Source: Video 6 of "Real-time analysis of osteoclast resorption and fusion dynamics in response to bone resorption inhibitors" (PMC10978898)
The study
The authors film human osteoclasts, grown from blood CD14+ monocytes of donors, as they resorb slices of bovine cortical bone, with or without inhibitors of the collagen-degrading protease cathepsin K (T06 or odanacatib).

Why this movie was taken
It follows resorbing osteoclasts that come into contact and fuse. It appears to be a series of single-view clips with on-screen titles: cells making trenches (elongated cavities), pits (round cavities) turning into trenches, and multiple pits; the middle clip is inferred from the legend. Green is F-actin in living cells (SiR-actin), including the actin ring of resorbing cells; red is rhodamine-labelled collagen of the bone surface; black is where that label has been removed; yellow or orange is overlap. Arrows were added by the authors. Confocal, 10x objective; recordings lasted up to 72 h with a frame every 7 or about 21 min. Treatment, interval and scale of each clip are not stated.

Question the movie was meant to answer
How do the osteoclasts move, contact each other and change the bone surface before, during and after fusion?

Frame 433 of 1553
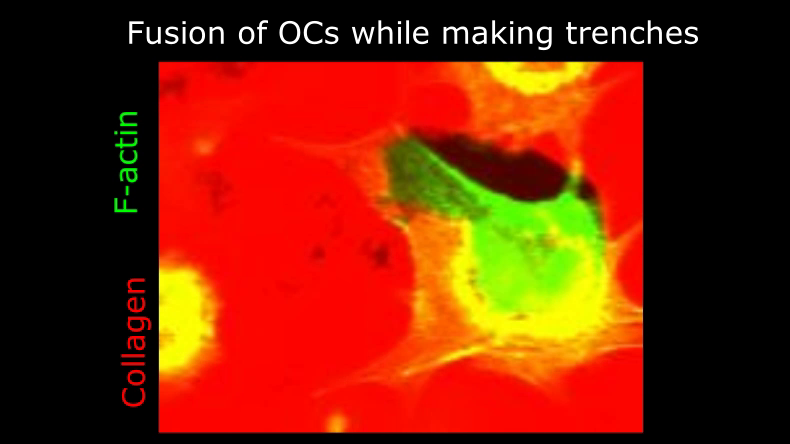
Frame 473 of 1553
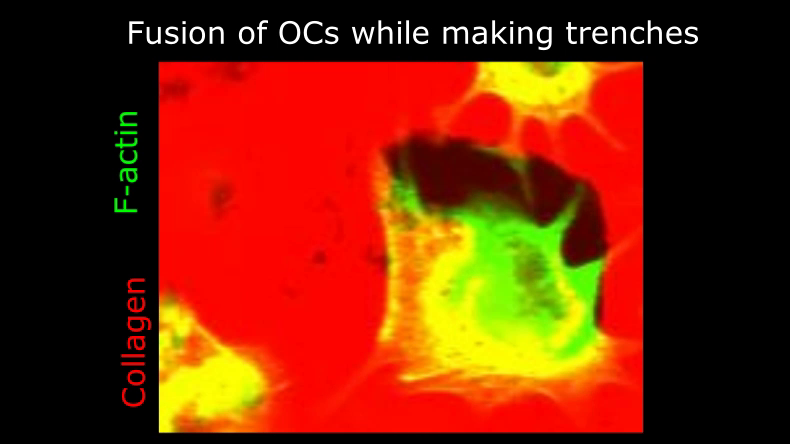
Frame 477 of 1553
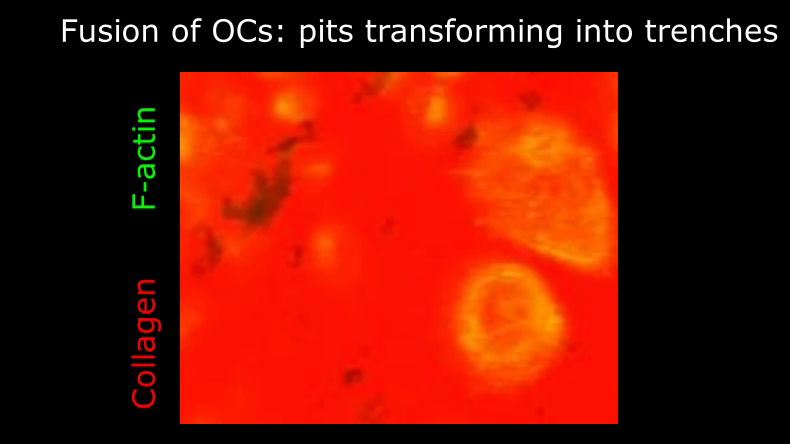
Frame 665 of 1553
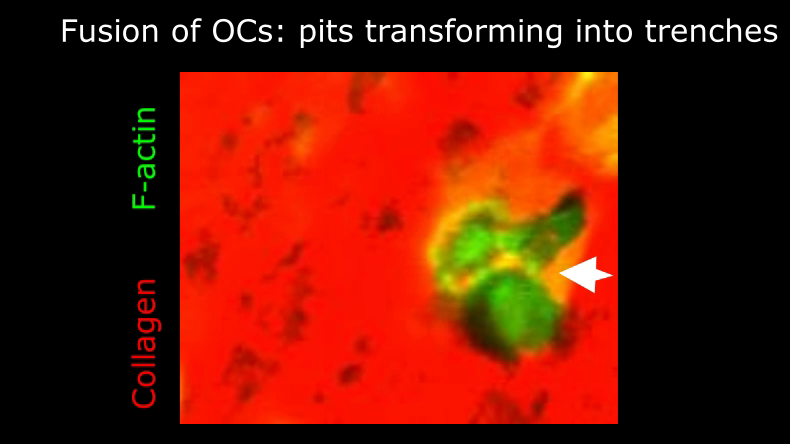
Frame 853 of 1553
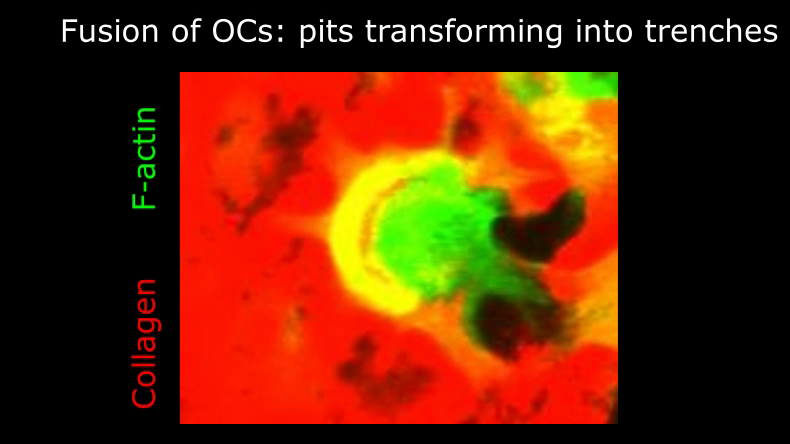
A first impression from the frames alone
After joining, one of two sealing zones is dismantled and the mobile one persists. Seen: both cells had an actin ring and cleared collagen before contact. After the gap closed, the pit-former's rim faded and its outer pit margin was left bare (651-665), while the partner's ring thickened, widened and opened into a crescent. Inference: a merged cell may be unable to support two rings and may select one through competition for actin, integrin or secretory traffic, favouring the one already moving. This could make fusion a route by which a stationary resorber is recruited into trench mode. Membrane merger is not marked.

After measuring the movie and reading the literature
One of two touching osteoclasts loses its ring
When two bone-eating cells met, one actin ring faded over hours and the other grew, but the lost ring was about as old as such rings usually get, and in the other clearly scorable filmed meeting it was the moving cell's ring that was lost.

What could not be tested comes first: membrane merger is unmarked, no unfused cells of matched ring age were measured, and only two meetings of ringed cells could be scored clearly, with a third probable. Causes are therefore inferred.

A bone-resorbing osteoclast seals itself to bone with an actin ring. The first reader saw two ringed cells meet, one ring vanish and the moving cell's ring survive, and suggested that a fused cell selects one ring, favouring the mobile one.

The visible change is real (one event). The far side of the pit-former's ring had contrast 134 at frame 553, 92 by 601, 14 by 616, a partial recovery to 57 by 634, then nothing lasting from 655-664; its outer margin was bare by 670-676. The partner's bright actin area grew severalfold, so bleaching or scaling cannot explain the loss. The partner's ring enlarged at 664-694 and became a crescent from about 787. The decline had begun while a dark slit still separated the cells at 613-616, and most of the pit's measured clearing came during the decline.

The mobility rule fails: it holds in 1 of 2 clear events. In the Video 5 control clip a trench-making cell with a bright crescent meets a smaller ringed cell; a new ring appears at the junction at 298, both coexist to 313, then the crescent collapses by 316 and the new ring takes over.

Ordinary turnover is enough for clip 2. I estimate the lost ring lived roughly 11-18 hours, by imprecise matching to Fig. 7A's timed panels; the paper reports 12.5 ± 6.0 hours for control pits, ending in ring disassembly, and an isolated pit cell in Video S2 also loses its ring. The authors label the 19h30m panel, already with one ring, pre-fusion.

Evidence against that reading: the near-side arc changed first, the steepest drop coincided with close contact, and the ring rebounded before its final loss. Contact-triggered loss is nearly as likely. In the T06 300 nM clip two ring structures also coexist before one dominates. So two rings may resolve to one after cells join (two clear, one probable of three scored), but those were chosen because they were legible, and other clips were too saturated or crowded.

The source paper pictures this event (Fig. 7A) and counts fusions and speed; the passages I read do not score ring fate. The nearest paper, PMC5482982, describes pit-end disassembly and ring-to-crescent conversion. Left as new are only these few ring fates.

A decisive test needs content mixing, dozens of fusions, and ring-loss times in unfused cells of matched ring age.

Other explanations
1. Close contact or fusion triggers reduction to one ring, with no mobility rule: about 42%. For: the drop coincides with contact; the Video 5 control clip holds an old crescent and a new ring for about six sampled frames (298-313), then the old one collapses (box p95 247 to 158, 313 to 316; partly because it leaves the box and contracts) while the new rises 137 to 222 and to about 250. The T06 300 nM clip shows two ring structures joined by a bridge from about 946 to 1012, then one large ring with a compact remnant. Two clear and one probable of three events scored end with one main ring; selected by legibility, no unfused denominator. Against: coexistence lasts many frames, merger times unknown, rings turn over anyway.
2. As proposed, the already mobile ring wins by competition: about 5%. For: clip 2, 1 of 2 clear events, and there the 'mobile' ring had only just left a short cavity and became a crescent later. Against: in the control clip the established trench crescent is lost and a newly built ring persists. Competition for actin, integrin or traffic was not tested.
3. Bleaching, focus or scaling artefact: about 3%. The partner brightens in the same frames; brief blur at 652-661 cannot explain lasting loss.

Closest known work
Nearest: PMC5482982 (opened, passages), same bone assay: pit sealing zones last through the pit, then are disassembled; most trenches start as pits without losing the ring. Same: ring loss at pit end, ring-to-crescent change. Left as new: only the ring fates in a few meetings of two ringed cells.
PMC5979552 (opened, passages): review; on glass the podosome belt becomes a zipper-like structure where two cells meet, and actin assemblies often fuse and split. Differs: not two resorbing cells on bone.
PMC7554939 (opened, passages): review of actin in osteoclast fusion; says fusion on bone or dentine should be examined in future.
PMC3827903 (opened; word search for multiple rings or fusion, no match): abstract reports crescent rings in trail formers.
PMC5550915 and PMC6221100 (abstracts only): zipper structure; partner selection in fusion.

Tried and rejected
Drift registration on red failed (saturation), not used. Ring lifetime in Video S2 was only qualitative: panels too small, clocks not comparable. Not run: ring-loss rate in unfused cells matched for age; dating of membrane merger (no marker). Video 6 clip 3 and the Video 5 T06 200 nM and ODN clips were looked at for ring fate and are too saturated or crowded to score, so they count neither way. Video 6 clip 1 cannot test the rule: the incoming elongated cell has no evident ring (supplied overview frames).

